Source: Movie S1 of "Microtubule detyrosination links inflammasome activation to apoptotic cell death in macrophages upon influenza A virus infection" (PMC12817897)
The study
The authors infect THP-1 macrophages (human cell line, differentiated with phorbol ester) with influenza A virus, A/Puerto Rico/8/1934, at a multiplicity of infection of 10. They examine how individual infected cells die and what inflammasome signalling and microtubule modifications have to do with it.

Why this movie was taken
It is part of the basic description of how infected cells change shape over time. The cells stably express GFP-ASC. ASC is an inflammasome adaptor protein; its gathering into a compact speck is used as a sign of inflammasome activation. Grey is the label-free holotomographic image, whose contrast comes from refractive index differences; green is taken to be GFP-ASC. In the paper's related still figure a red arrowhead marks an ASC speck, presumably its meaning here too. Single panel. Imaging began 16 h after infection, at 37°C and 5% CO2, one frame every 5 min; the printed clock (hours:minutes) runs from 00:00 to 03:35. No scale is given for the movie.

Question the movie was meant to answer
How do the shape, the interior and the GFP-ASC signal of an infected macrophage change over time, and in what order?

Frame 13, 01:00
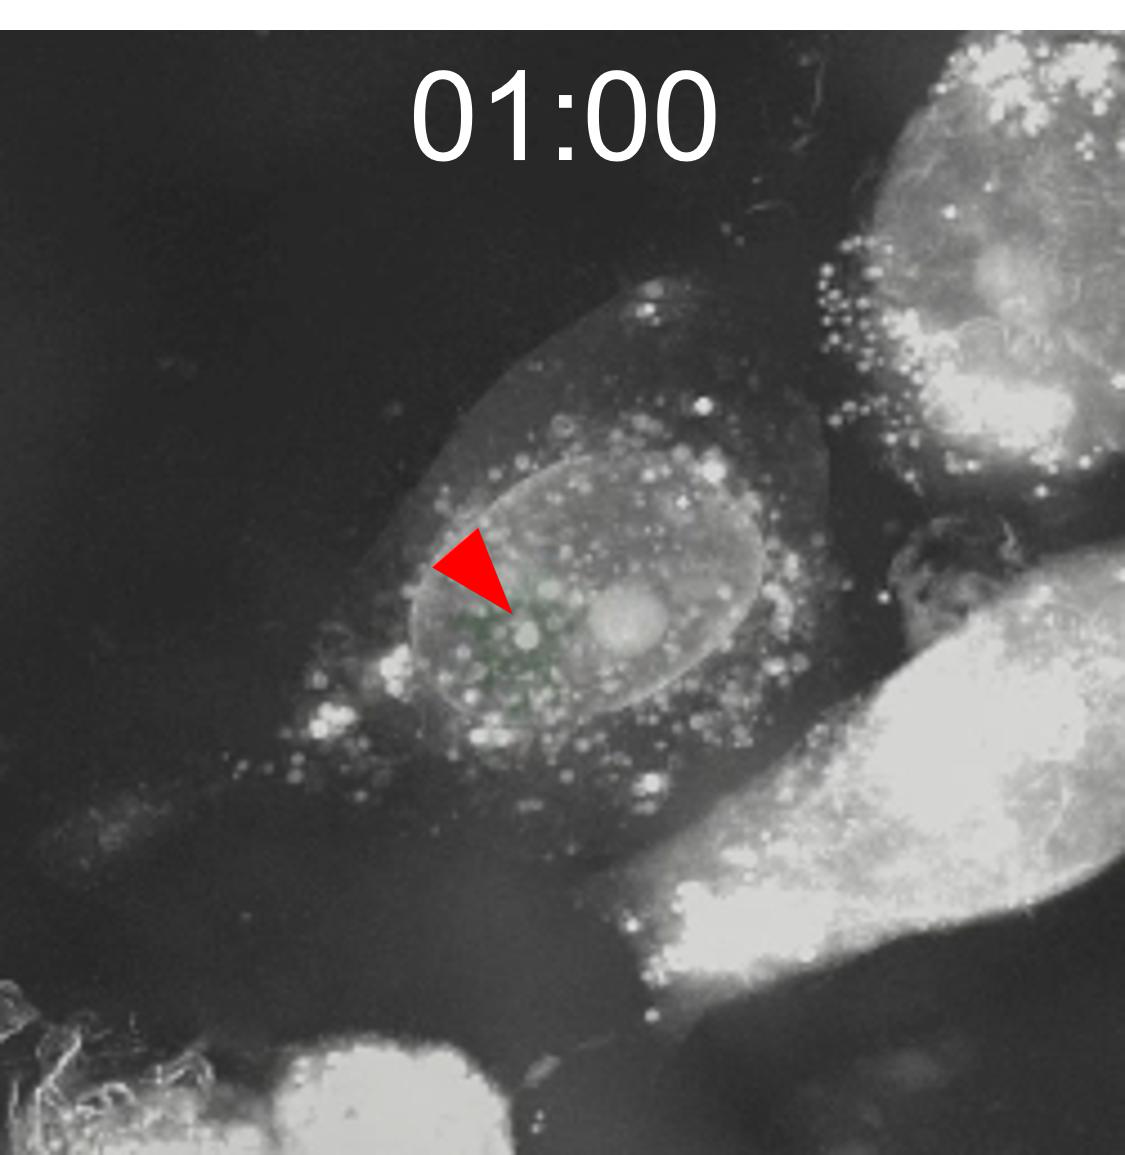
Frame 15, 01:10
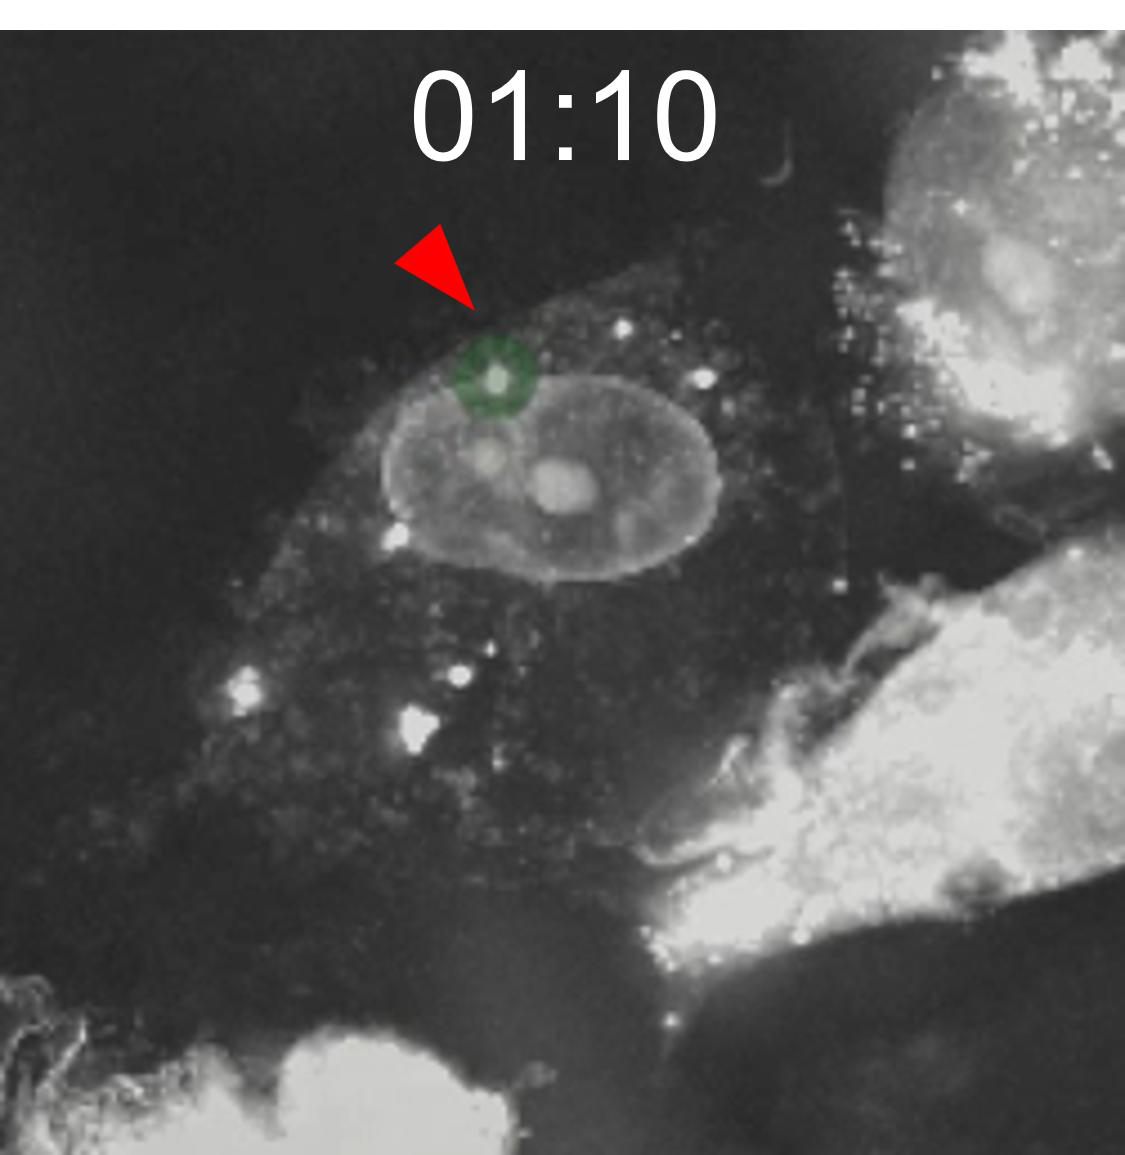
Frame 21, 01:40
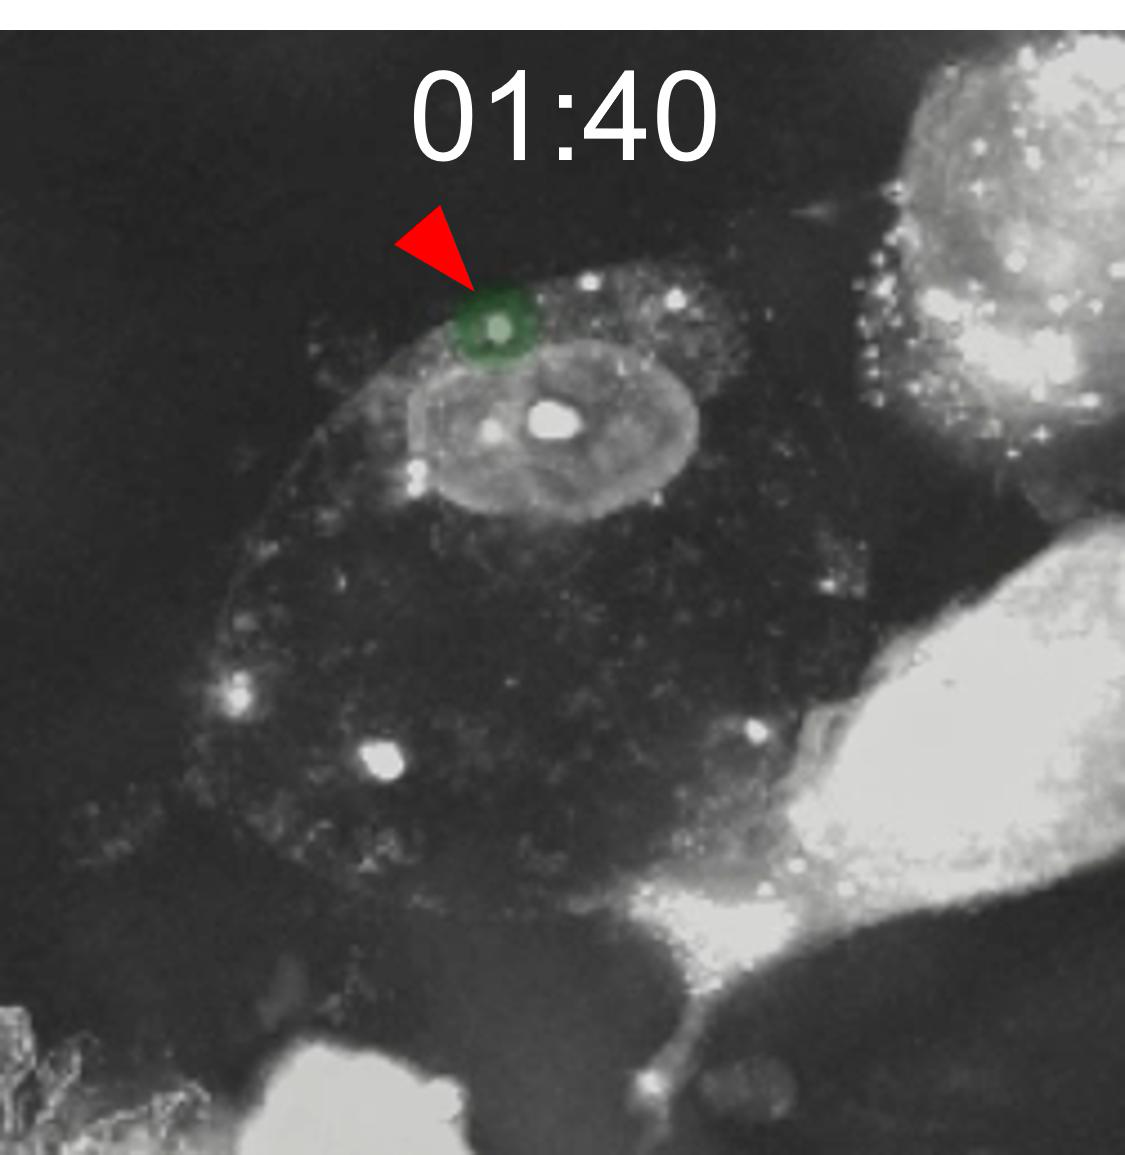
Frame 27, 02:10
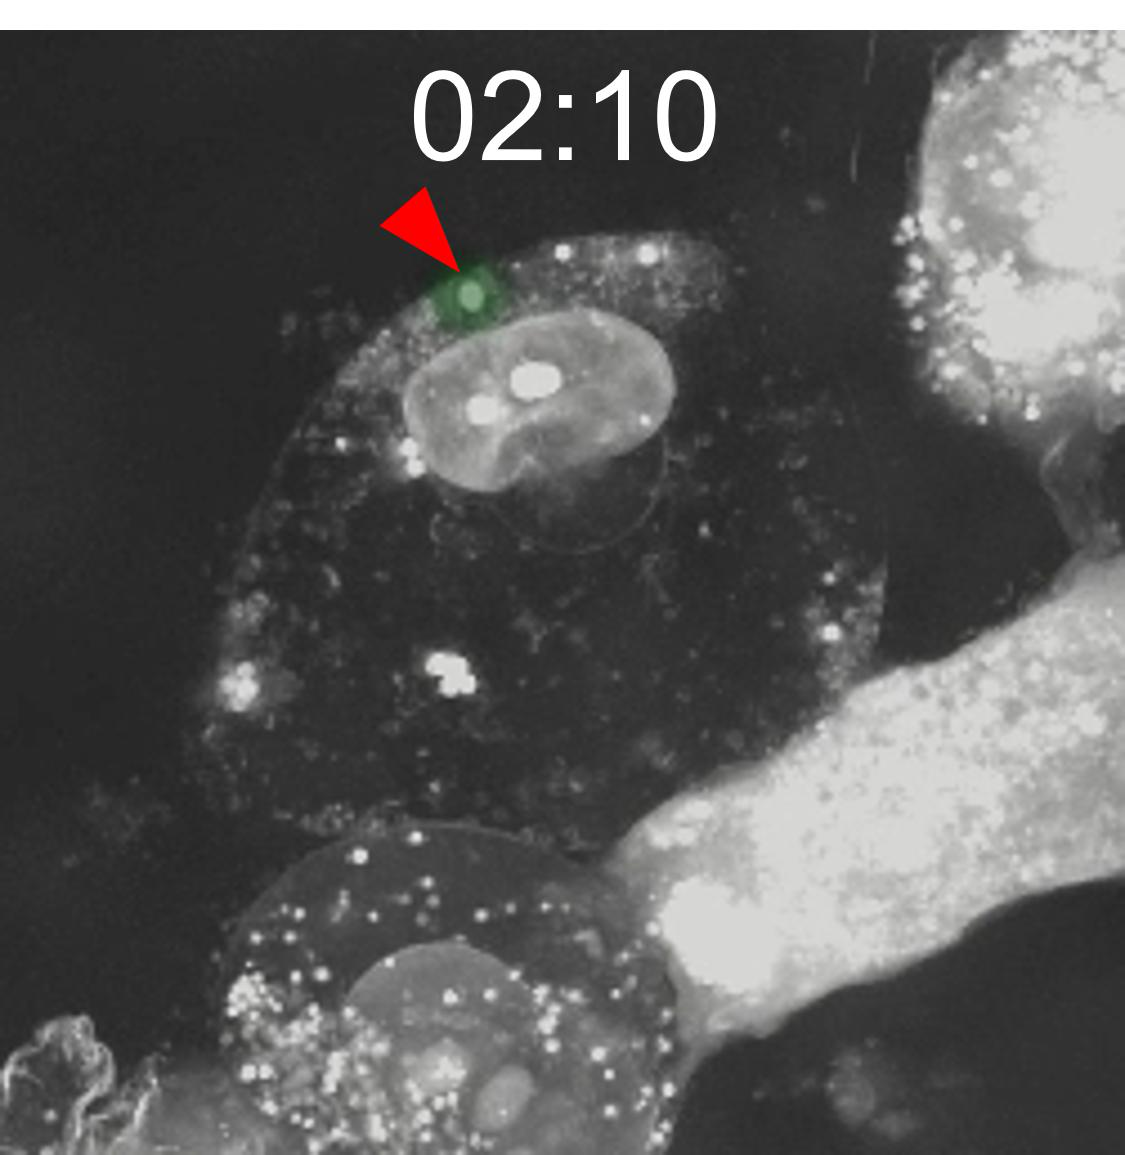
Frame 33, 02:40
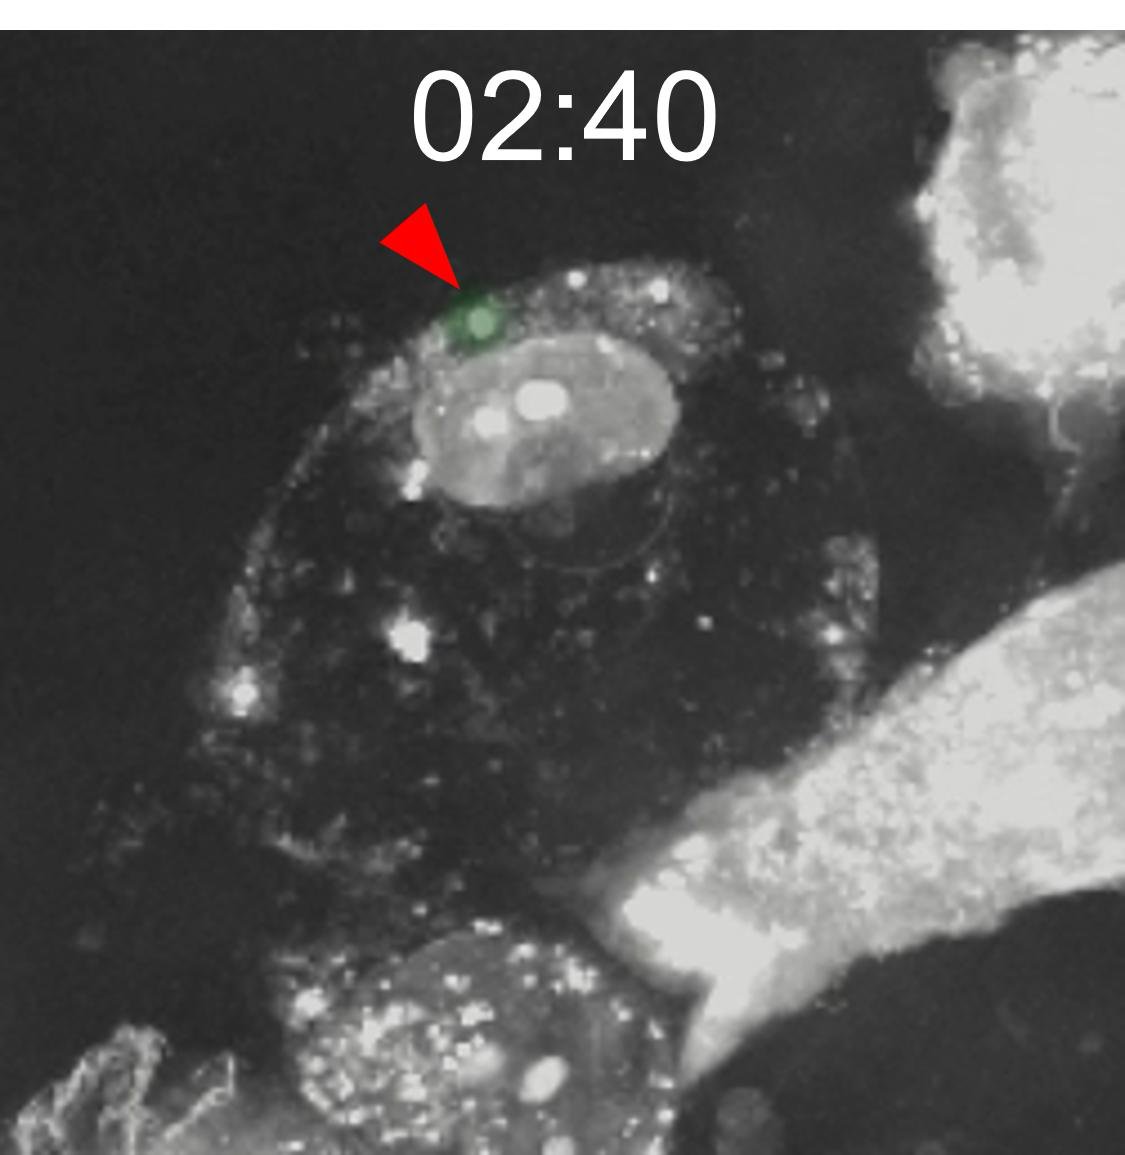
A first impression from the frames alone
The dense state partly reverses in a cell that does not lyse. Frames show: the elongated macrophage turns nearly uniformly dense at about 00:55-01:00 and stays so to about 01:40. From about 01:50-02:00 its body shows internal texture again, and later a paler presumed nuclear region reappears, while it keeps moving and never balloons. The notes call it dense throughout, but its body clearly pales. Inference: it may recover volume, spread and thin, or repair membrane damage, making it a possible survivor of the state that precedes lysis in two neighbours. It may also simply have flattened.

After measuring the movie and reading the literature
Bright macrophage partly pales as it changes shape
One macrophage in an influenza-infected culture becomes so optically dense that the picture saturates, then partly pales within about 15 minutes as bright material appears further along the cell, and it has not burst when the movie ends; a change of shape is the likelier reading, and recovery from a deadly state is untested.

What cannot be tested comes first: the movie gives no volume, refractive index, dry mass, membrane or viability measure, so whether this cell recovered from anything is open.

What is seen, in one cell, is sound. The elongated macrophage brightens and partly pales: its saturated interior fraction is 0.14 early, 0.72 in frames 16-22 and about 0.3 from frame 24 on; the unclipped lower tail (163, 193, 168, 177) agrees. Background is steady and another cell brightens meanwhile, so display scaling is not the cause. The uniformly bright phase is shorter than first reported, about 01:25-01:40, and the main fall takes 10-15 min.

The brightness does not simply vanish. While body saturation falls from about 0.95 to 0.42, the pale neck to its left rises to 0.7, peaking at 0.89 at frame 29. The outline grows 15% and the neck doubles in width at the same step. A compact cell that extended again, its contents shifting along it, is the simplest account. It is not proved. The opposition of neck and body holds in frames 17-30 (rho -0.68) but not over all frames (+0.07) or frame to frame (-0.15); the area relation rests largely on one step, depends on threshold and disappears in frames 25-44. Late on, both regions are below their peaks, so real dilution may contribute.

Is it a survivor of a pre-lytic state? Two of three ballooning cells brightened first; the third, the annotated speck-forming cell, did not, so brightening is not a required step. This cell shows no GFP-ASC speck, but neither do the two neighbours that ballooned, so that does not separate them. Paling is not safety: the upper-right cell pales one frame before ballooning, and the dense cell of Movie S2 fades while disintegrating. Nor is an unruptured outline: the paper reports PI-positive cells without overt rupture. In favour of viability, the cell keeps moving and stays unlysed for about 100 min; its later fate is unseen.

The paper does not describe this cell; Fig 2 shows the other movie, Figs 1 and 4 fixed end points, and Fig 7 only fatal outcomes. Links between shape, volume and density are known, as is reversible gasdermin permeability in THP-1. What remains new is one unreplicated cell. Raw tomograms and a membrane dye would decide: constant volume and mean index would leave reshaping; larger volume at constant dry mass would show dilution.

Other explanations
1. Real volume loss followed by volume recovery, no death programme: about 0.20. For: both regions end below peak, texture returns. Against: localised, stepwise fading; no volume data. May coexist with spreading.
2. Recovery from a sublethal pyroptotic or apoptotic state: about 0.07. For: 2 of 3 ballooning cells became bright first (lower-left median 155 to 205, balloons at frame 25; upper-right saturated fraction 0.08 at frame 15 to 0.58 at frame 33, balloons at frame 35). Against: 1 of 3, the annotated speck-forming cell, did not (90th percentile 157-178 in frames 1-12; the 0.03 saturated from frame 11 coincides with the drawn red arrow). No GFP-ASC speck in the paling cell, but this does NOT discriminate: the two neighbours that ballooned show none in view either (maximum green excess about 4 in each, against 14-43 for the annotated speck). No death or repair marker.
3. Early or terminal dying change: about 0.10. For: the upper-right cell pales in its last frame before ballooning (0.58 to 0.35, frames 33-34) and the dense Movie S2 cell fades while disintegrating, so paling is not survival. Against: this cell keeps its outline about 100 min more; later fate unseen.
4. Focus or z movement of the cell through a slice: about 0.07. Against: corpse edge measure roughly steady, 1.3-1.8 after frame 15; neck brightens while body fades. Not fully excluded.
5. Display scaling: under 0.01.

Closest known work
Nearest: PMC9090331 (opened): cells change volume as they change shape; fast-spreading HeLa lose volume transiently. Same: shape and volume coupled on a tens-of-minutes scale. Differs: uninfected, measured volume, and spreading there gives volume loss, the opposite of dilution.
PMC9597509 (opened): compact MDCK cells are denser than spread ones; density changes with detachment and respreading. Same direction as here; not infected macrophages.
PMC12501301 (opened): gasdermin-D permeability reversible in THP-1 after nigericin washout. Same cell line; trigger removed, no density.
PMC6294780 (opened): mouse macrophage pyroptosis; swelling starts about 13 min before rupture. No dense-then-pale survivor in passages read.
PMC6170572 (opened): anastasis review; shrinkage reverses after stimulus removal.
PMC13139490 (opened): THP-1 ASC speck lifetimes; no density.
PMC13508796 (not opened, listed): holographic tomography of early virus-induced responses.
LEFT AS NEW: only that one cell in an influenza-infected macrophage culture shows a partly reversed bright phase among lysing neighbours.

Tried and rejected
Display rescaling. Repeated frames. Defocus as sole cause (unlikely). Dense state as a general step before lysis (absent in the annotated cell). Paling as proof of survival. Lack of a GFP-ASC speck as evidence that this cell differed from the lysing neighbours (they show none either; withdrawn). A tight area-density law (threshold dependent, absent within frames 25-44; withdrawn). Dry mass from the movie: impossible with clipping and the cut edge; only a capped sum. Segmentation merges with the upper cell in frames 1, 3, 4 and 10, so area is used from frame 11. One analysis returned nothing and was rerun. Searches found no report of this transition in influenza-infected macrophages.

